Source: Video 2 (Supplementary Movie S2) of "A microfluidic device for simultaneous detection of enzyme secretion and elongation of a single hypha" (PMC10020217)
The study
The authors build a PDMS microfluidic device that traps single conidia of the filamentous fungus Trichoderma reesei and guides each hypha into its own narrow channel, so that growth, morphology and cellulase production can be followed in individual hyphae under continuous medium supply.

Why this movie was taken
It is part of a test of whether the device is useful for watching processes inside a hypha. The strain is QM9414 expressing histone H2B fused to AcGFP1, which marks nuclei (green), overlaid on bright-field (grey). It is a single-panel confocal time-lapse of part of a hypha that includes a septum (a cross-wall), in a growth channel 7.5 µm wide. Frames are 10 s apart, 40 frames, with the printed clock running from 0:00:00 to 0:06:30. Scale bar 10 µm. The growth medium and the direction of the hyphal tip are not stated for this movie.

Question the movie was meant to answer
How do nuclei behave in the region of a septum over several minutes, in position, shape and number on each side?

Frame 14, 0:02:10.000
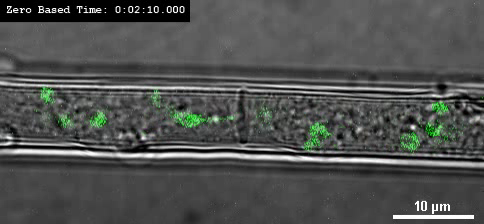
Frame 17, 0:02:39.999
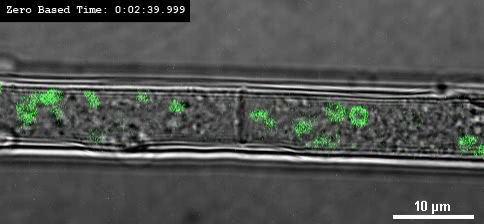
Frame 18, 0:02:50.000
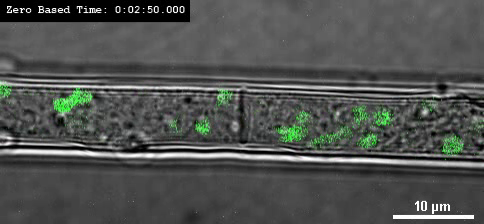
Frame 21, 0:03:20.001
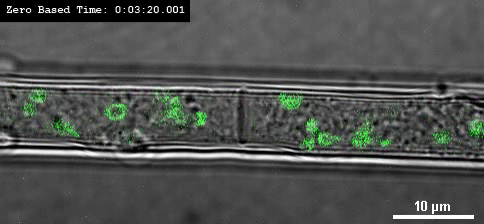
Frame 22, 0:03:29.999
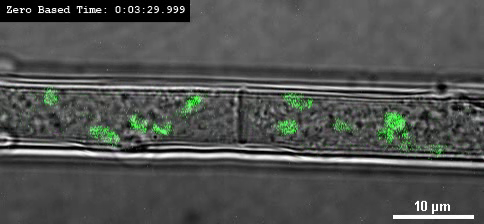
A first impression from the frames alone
Downstream transport seems to stall or reverse while a nucleus is entering or filling the pore. Seen: the two clearest threads, at 130 s and 250 s, coincide with unusually small downstream motion. From 120 to 130 s one likely match advances about 2 µm and another appears about 2 µm further back, while an upstream match makes about 5 µm. From 240 to 250 s the two wall-side nuclei downstream show almost no net advance. Inference: a nucleus in the pore could act as a temporary plug, so queueing, stall and surge would be a single cycle. The upstream-downstream mismatch is also not what one incompressible stream in a hypha of equal width should show, so motors may move some nuclei relative to the cytoplasm. There are only two events and the matches are tentative.

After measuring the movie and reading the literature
Do nuclei stall behind a blocked pore? Unproven
In two moments of one fungal thread a nucleus stretches towards or through the hole in a cross-wall and the nuclei beyond seem to barely advance, but five other moments with a nucleus at the wall show no such slowing and the 10-second frames cannot show whether it was real.

The test that would settle this, inert tracers at fast frame rates, cannot be run: cytoplasmic texture decorrelates between 10 s frames. What follows is one hypha, one septum and two chosen events.

Nuclei of this Trichoderma hypha cross a septum through a central pore, and twice one is caught drawn into a thread. At 250 s the tail crosses the septum; at 130 s it stops about 1 µm short, so only one of two threads is seen in the pore. The first reader's downstream positions exist: in 13-14 one likely match is 1.9 µm forward and another 2.1 µm back; in 25-26 two wall-side nuclei barely move.

Part of the observation survives. If nuclei are paired one-to-one assuming 3.5 µm of forward travel, the downstream medians for the two intervals are -0.1 and -0.5 µm against 3.0 µm overall, third and first slowest of 39, and upstream nuclei are faster. I had not measured this at first, and it goes against calling the pattern nothing. It is post hoc, since these intervals were picked for looking slow, and the rank shifts to 12th and 9th with no assumed travel.

The link to pore occupancy does not survive. Seven frames have green at the septum. The five not linked to the threads are preceded by a mean advance of 3.3 µm (p = 0.85 for slower); none shows a stall or reversal. After them the result is mixed, with p from 0.03 to 0.38 depending on assumed travel. Intervals starting at a thread advance 1.7 and 3.2 µm. Interval 24-25, with no green at the septum when it ends, is as slow as the chosen ones. Counting stall-like partners without any assumed direction gives 57% in the thread-ending intervals, 51% overall and 42% by chance. Two events give poor power if half the nuclei are lost between frames: 0.26. Crossings between frames go unseen.

Pairings are unsafe because spacing is 3.3 µm, with 3.75 candidates within 10 µm, while author-tracked nuclei move about 4-5 µm per frame. Downstream green falls from 850 to 264 px at frame 26 and returns to 1616 px, so nuclei moved far or left focus. The incompressibility argument needs a fluid speed nobody has measured here.

The paper shows septal passage (S3E) and a nucleus impeded by a vacuole (S3G), not a nuclear plug. Podospora nuclei pause and stretch at pores. Plugging by a nucleus is an untested idea that this movie does not support.

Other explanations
1. A nucleus in the pore briefly plugs it (about 10%). For: both chosen intervals have short best matches. Against: 0 of 5 other septum-occupied frames preceded by a stall; intervals starting at a thread not slower; frame 14 tail short of the septum.
2. Slow or fluctuating flow that happened to fall on these intervals, unrelated to the pore (about 15%). For: interval 24-25 is as slow with no green at the septum at its end. Against: individual speeds not reliably measured.
Motors moving some nuclei against the stream could contribute to any of these. For: retrograde nuclei in the same strain (Fig. S3D, Movie S4). Against: the up/down mismatch here rests on ambiguous matches and cytoplasmic speed is unmeasured.
Stage drift or repeated frames: rejected. Likelihoods are judgements.

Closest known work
Nearest: PMC13556228 (opened, passages): Podospora male nuclei often pause before septa, stretch and squeeze through pores, driven by microtubules. Same: thread-like passage through a pore. Differs: sexual hyphae; no claim in the passages read that a nucleus in the pore stalls others beyond it. PMC10020217 (opened, source): passage at this septum and obstruction by a vacuole; no nucleus-as-plug. PMC6775453 (opened, passages): Phytophthora nuclei carried by mass flow while others are anchored or move against it; oomycete, no pore effect in passages read. PMC2694278 (opened): Woronin bodies at the pore would restrict streaming; different plug. PMC7600787 (opened, passages): review, streaming prevented by Woronin-body or protein plugs. PMC12456952 (opened, passages): nuclear number in Aspergillus oryzae, not relevant. Left as new: only the nucleus-as-plug idea, which this movie does not support.

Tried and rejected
Whole-side green cross-correlation (peaks as high for unrelated frames) and bright-field texture correlation (no moving peak). Movie 4 as a control: its excess at zero displacement is unsafe because of cross-faded or repeated frames and a crop that mixes panels. Pore occupancy in Movie 1: septa too small and 30 s per frame. Forward-biased matching as evidence for a stall: kept as adverse to my reading, but it depends on the assumed travel.

